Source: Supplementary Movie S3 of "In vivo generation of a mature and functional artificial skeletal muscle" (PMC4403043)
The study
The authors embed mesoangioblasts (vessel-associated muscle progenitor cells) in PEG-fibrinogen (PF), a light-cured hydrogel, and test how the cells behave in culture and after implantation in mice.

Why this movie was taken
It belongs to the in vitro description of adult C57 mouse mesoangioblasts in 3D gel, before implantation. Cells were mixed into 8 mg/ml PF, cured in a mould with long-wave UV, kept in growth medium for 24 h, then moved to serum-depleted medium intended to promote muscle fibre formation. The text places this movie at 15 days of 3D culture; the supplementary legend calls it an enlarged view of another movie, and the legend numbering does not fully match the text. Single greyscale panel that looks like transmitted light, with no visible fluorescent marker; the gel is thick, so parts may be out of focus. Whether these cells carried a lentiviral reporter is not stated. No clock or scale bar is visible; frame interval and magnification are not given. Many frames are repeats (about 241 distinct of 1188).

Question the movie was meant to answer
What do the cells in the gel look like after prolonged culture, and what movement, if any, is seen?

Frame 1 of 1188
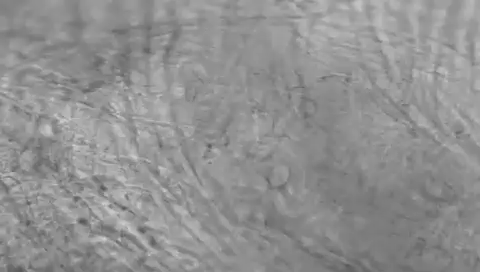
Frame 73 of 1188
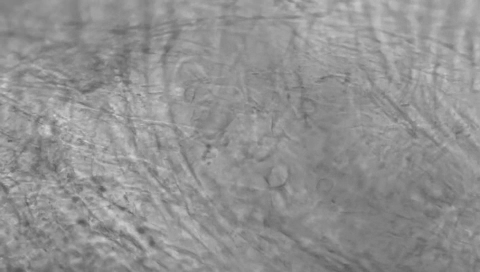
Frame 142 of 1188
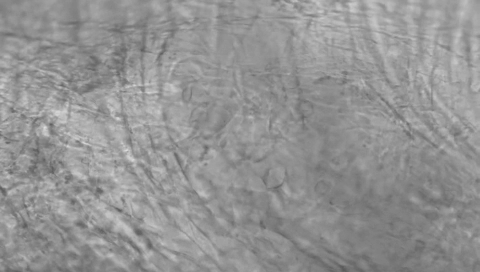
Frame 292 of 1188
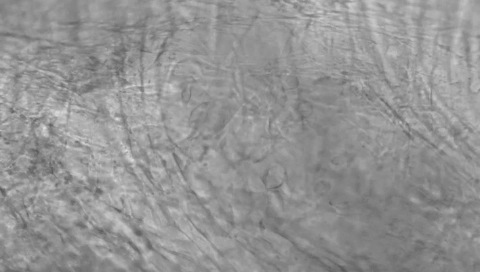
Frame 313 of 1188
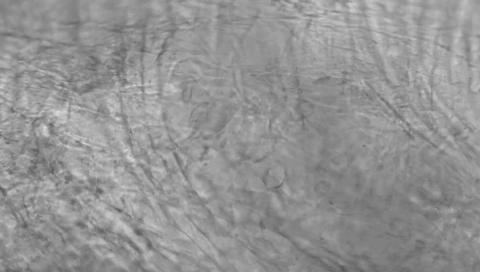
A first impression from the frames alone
Separated regions move together in every event, with no noted local twitch. In the displaced images (305, 391, 610, 779) both fibre groups and the bodies between them have moved, and the notes record no region moving on its own in 21 events. Independent myotubes differing in maturity would be expected to twitch separately at times. One electrically coupled group, a dominant pacemaker cell, or a strong contractor outside the field dragging a passive network would all explain this. Unequal displacement argues against a stage jump but does not distinguish these options. It is not clear that the visible strands contract at all.

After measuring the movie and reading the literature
Muscle gel heaves together, yet strands twitch alone
In a 15-day muscle-cell gel the whole microscope field shifts together 21 times, but one spot also moves alone about three times, and in the wider-view movie one part of a bundle twitches alone 19 times, so shared movement is not proof of an electrical link.

What cannot be tested comes first. The movie has no electrical or calcium signal, no treatment and no clock, and most events rise within one sampled frame. It cannot say whether the heaves are electrically coupled.

The first reader saw separated fibre groups move together and none move alone. The first part holds in 21 of 21 events. One spatial pattern explains 98.7% of the motion, and regional amplitudes keep fixed ratios, varying 1-3%. The shift is not rigid: both strand groups shorten by 0.7-2.0% in all 21 events, far above resting scatter. They do shorten; whether they pull or are squeezed is inference.

The second part does not hold. Between events, one top-centre spot tugs its surroundings at frames 191, 211 and 1111. These are the three largest local shifts among 151 resting transitions, 0.55-0.66 pixel against a median of 0.02. That is easily missed by eye, but injected half-pixel shifts are recovered. Two of the three fall on inferred codec refreshes, so only 191 is fully clean; the other 24 of 26 refreshes show nothing similar.

The stronger case is Movie S2, where the gel edge is visible. Tissue and rim heave in 23 runs, while a speck outside the gel stayed still in the four events tested, so the stage did not jump. Between heaves, one part of the bundle flicks inward and returns 19 times with the rim nearly still. Neighbouring bundle is dragged along by a smaller amount. S2 and S3 may be the same specimen, so this is not independent replication.

The count supports a narrow statement: in this culture, local contraction can occur without recruiting the whole field. A single sheet in which every fibre always fires together is therefore unlikely. A strong group dragging a connected network is my preferred reading, at about 60%; an electrically coupled subgroup with a few independent fibres fits nearly as well. Two measurements weakened my case: S2 events differ in direction, but direction also changes within one event, so this no longer supports several contractors; and fixed ratios in S3 suit coupling as well as dragging.

The source paper already reports that fibres 'contract the plug as whole', with matching legends. Fig 1, its source blots and the review-file passages add no motion data. Other papers report spontaneous contraction in the same gel, more concerted contraction on soft gels, and local force where myotubes do not connect. What is left is a small measured refinement: local twitches between reported whole-gel heaves.

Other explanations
Electrically coupled subgroup driving the heaves, with a few uncoupled fibres (about 25%): fits all 21 S3 events and the local twitches; untested. One coupled sheet containing every visible fibre, always firing together (about 5%): against, 19 local twitches in S2 and 1-3 in S3. It survives only if the local movements come from failed propagation or a subthreshold local response. Common chemical or mechanical trigger (about 5%): untested. Stage, table or focus jump as cause of the heaves (about 2%): against, still speck in 4 of 4 S2 events tested, nonuniform displacement and local strain in S3; S3 itself has no fixed landmark. Codec artefact for S3 local movements (about 10%): two of three coincide with a refresh; 191 does not and 24 of 26 refreshes show nothing. Does not account for S2.

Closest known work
Nearest: PMC4403043 (opened), the source: same movie, whole-plug contraction reported; what remains is the measured rank-one motion and the local twitches between heaves. PMC3579757 (opened): mesoangioblasts in 8 mg/ml PF with spontaneously contracting myofibres; no synchrony in the passages returned. PMC7411013 (opened): C2C12 on soft gelatin, contractions 'appear more concerted' on soft and medium substrates, no stringent analysis; other cells, 2D. PMC9956229 (opened): chick myotubes in collagen channels, stimulated contraction largely synchronous with some delayed myotubes, force thought local because myotubes do not connect end to end; stimulated, not spontaneous. PMC4337710 and PMC5760720 (opened, passages): 3D myobundles contract spontaneously; no local-against-global comparison returned.

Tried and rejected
TVL1 flow was too slow for all frames; windowed Lucas-Kanade used instead. S3 residual peaks in low-texture areas, S2 residuals at the featureless right margin and S3 frame 581 were not counted as twitches. S2 local candidates fell from 25-26 to 19 on strict criteria. Variation of S2 event direction was dropped as evidence of several contractors because direction also changes within events. S1: flow range exceeded 1 px over 99% of the field, a noise-inflated measure, so no claim of stillness around the S1 myotube is made. One patch-registration call failed and was replaced. Local twitches were not shown to trigger heaves: the next S2 heave follows after 12-90 frames. Rates in seconds are not given because there is no clock.

